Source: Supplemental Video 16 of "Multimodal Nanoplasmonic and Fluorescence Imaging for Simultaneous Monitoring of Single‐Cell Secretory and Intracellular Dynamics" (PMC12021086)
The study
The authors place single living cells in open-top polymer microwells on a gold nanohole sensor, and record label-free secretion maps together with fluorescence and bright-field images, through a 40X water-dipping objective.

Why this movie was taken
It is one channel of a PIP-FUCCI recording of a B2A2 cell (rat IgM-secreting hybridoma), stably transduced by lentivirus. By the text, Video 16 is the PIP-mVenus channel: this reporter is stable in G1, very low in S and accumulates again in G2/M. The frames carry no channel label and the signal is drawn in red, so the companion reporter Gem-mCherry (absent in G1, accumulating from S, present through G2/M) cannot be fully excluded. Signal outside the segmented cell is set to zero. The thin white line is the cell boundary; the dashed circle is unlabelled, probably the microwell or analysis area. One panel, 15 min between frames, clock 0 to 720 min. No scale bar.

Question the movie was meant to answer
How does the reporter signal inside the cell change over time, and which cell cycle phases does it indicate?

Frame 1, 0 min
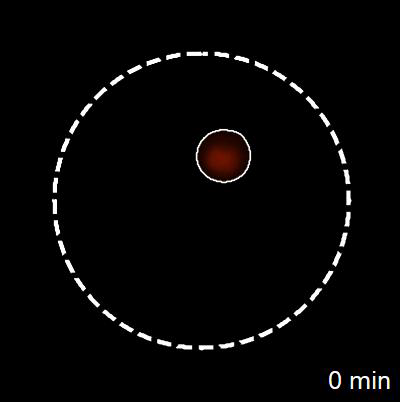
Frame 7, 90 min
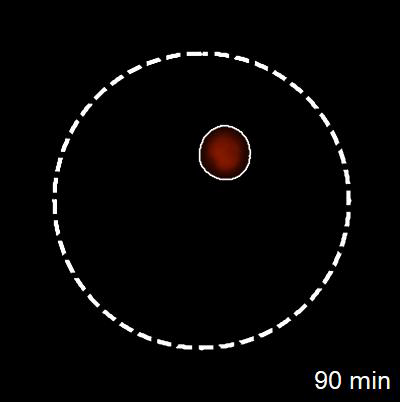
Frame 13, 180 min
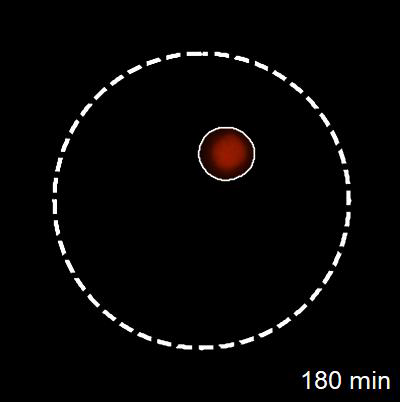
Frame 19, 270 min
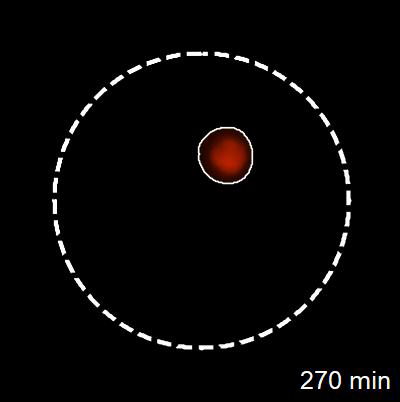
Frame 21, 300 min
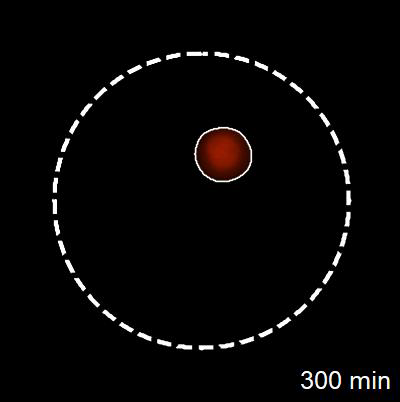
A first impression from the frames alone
The reporter behaves like Gem-mCherry, not the stated PIP-mVenus. Frames: the signal rises for over four hours in an undivided cell, spreads through the cell, collapses as the cell divides, stays low for about two hours in both daughters, then climbs again. Known biology: PIP-mVenus is lost at S-phase entry and should survive division and be present in G1, whereas Gem-mCherry is removed by APC/C at mitosis and through G1. Inference: the channel or video labels are probably swapped, or the PIP sensor does not work as expected in this hybridoma. Either would invert the phases assigned to the secretion data.

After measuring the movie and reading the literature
Video 16 is the geminin channel, mis-numbered
In the one dividing cell shown, the movie cited as the G1 reporter is really the companion geminin reporter behaving normally; the likeliest cause is that one movie was left out of the supplement and the later ones moved up a number, while the paper's own plots of this cell carry the right names.

Untested first: raw metadata are not available, twelve of the paper's other movies were not opened, and only one dividing cell (two daughters) is shown.

The first reader saw correctly that this reporter does not act like PIP-mVenus. Mean red in the mother climbs from 56 to about 98 over 255 min; from 345 min it spreads through the cell, as expected when the nuclear envelope opens (inference). Between 405 and 420 min the summed signal falls to 18%, and to 12% by 435 min, with no matching change in area. Bright-field shows division at that frame. Both daughters stay near the floor, then rise from 555 min. A geminin fragment is expected to do this: it is destroyed at the end of mitosis, kept low in G1 and rebuilt from S phase (established; PIP-FUCCI data in PMC11219882).

The inference splits. A wrong video label is supported. A failing sensor, or inverted phases for this cell, is not.

The figure decides. Figure 4f draws PIP green and Gem red; red goes dark at 7 h while green persists in both daughters to 7.5 h. Thirteen values read by eye from the Gem curve correlate with the movie at 0.998, PIP values at 0.14. The match holds within the mother (Gem 0.98, PIP 0.34), after division (0.999, -0.30) and in the smaller daughter (0.993, -0.29). The plotted PIP curve rises before division, passes through it and drops at about 7.5-8 h, as it should. In the other plotted cell, Video 11 is green and has the PIP pattern: 130 at 60 min, 30 at 105 min, low for hours, 173 at the end. So names and sensor look right in 2 of 2 plotted cells; the population data were not tested.

The cause is inferred from numbering. Text and supplement imply S15 bright-field, S16 PIP, S17 Gem, S18 IgM, S19 SYTOX; the article lists 18 videos. Videos 15-18 actually hold bright-field, red, a secretion map and a near-black map. A missing PIP movie with later files moved up fits 4 of 4; exchanging 16 and 17 does not. Video 18 has no measurable signal, so calling it SYTOX rests on the figure.

Red rises roughly 75-105 min after the published PIP drop. A slight geminin lag after S entry is known in HUVEC (PMC11564245); I did not compare lengths. The result is a file-labelling error without new biology, and it gives no reason to change this cell's phase assignments.

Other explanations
1. PIP and Gem swapped throughout, phases of this cell inverted (first reader): about 0.01. Against: Fig. 4g and 4h have the right shapes for their names; Video 11, cited as PIP, is green: 119-130 to 60 min, 30 at 105 min, 24-27 to 435 min, 173 at 1200 min, the PIP pattern. That is 2 of 2 plotted cells.
2. PIP sensor fails in this hybridoma: about 0.01, for these two cells only. Against: the same curves. The population in Fig. 4j,k was not tested.
3. Only Videos 16 and 17 exchanged: about 0.01. Against: Video 17 is a secretion map.
4. File 16 is a stray duplicate or misplaced Gem file rather than part of a shift: about 0.04. It does not by itself explain Videos 17, 18 and the missing 19.
5. Collapse from focus or cell loss or bleaching: below 0.01. Against: bright-field daughters remain in view with visible structure; one-frame drop at division; recovery of both daughters.

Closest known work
Nearest: PMC12021086 (source, opened), which plots the same rise, collapse and recovery as Gem-mCherry; only the video number differs. PMC11219882 (passages opened): PIP-FUCCI in human intestinal epithelial cells, Gem negligible in G1, present through S and G2/M to cytokinesis, then rapidly dims; same reporter behaviour, different cells. PMC11564245 (passages opened): PIP-FUCCI in HUVEC, mVenus lost at G1/S and a slight lag of Gem accumulation; same direction as the lag here, whose size was not compared. The original PIP-FUCCI paper (cited there as Grant et al.) was not found in searches 23 and 27 and not opened. Left as new: nothing biological, only the numbering error.

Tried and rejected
A check failed (script error), no data. Rejected: dilution, saturation, focus or cell loss, global channel swap, 16/17 exchange. Measurements not helping or against: PIP curve correlates weakly positively with the movie in the mother alone (r = 0.34, 7 points, p = 0.45), so PIP is rejected mainly by shape and by the daughters; Video 18 carries no measurable signal even at gain 8; Fig. 4f at 7 h shows two outlines where the 420 min frame has three, an unexplained one-frame discrepancy; figure values were read by eye from a small image. No correction notice in one search.

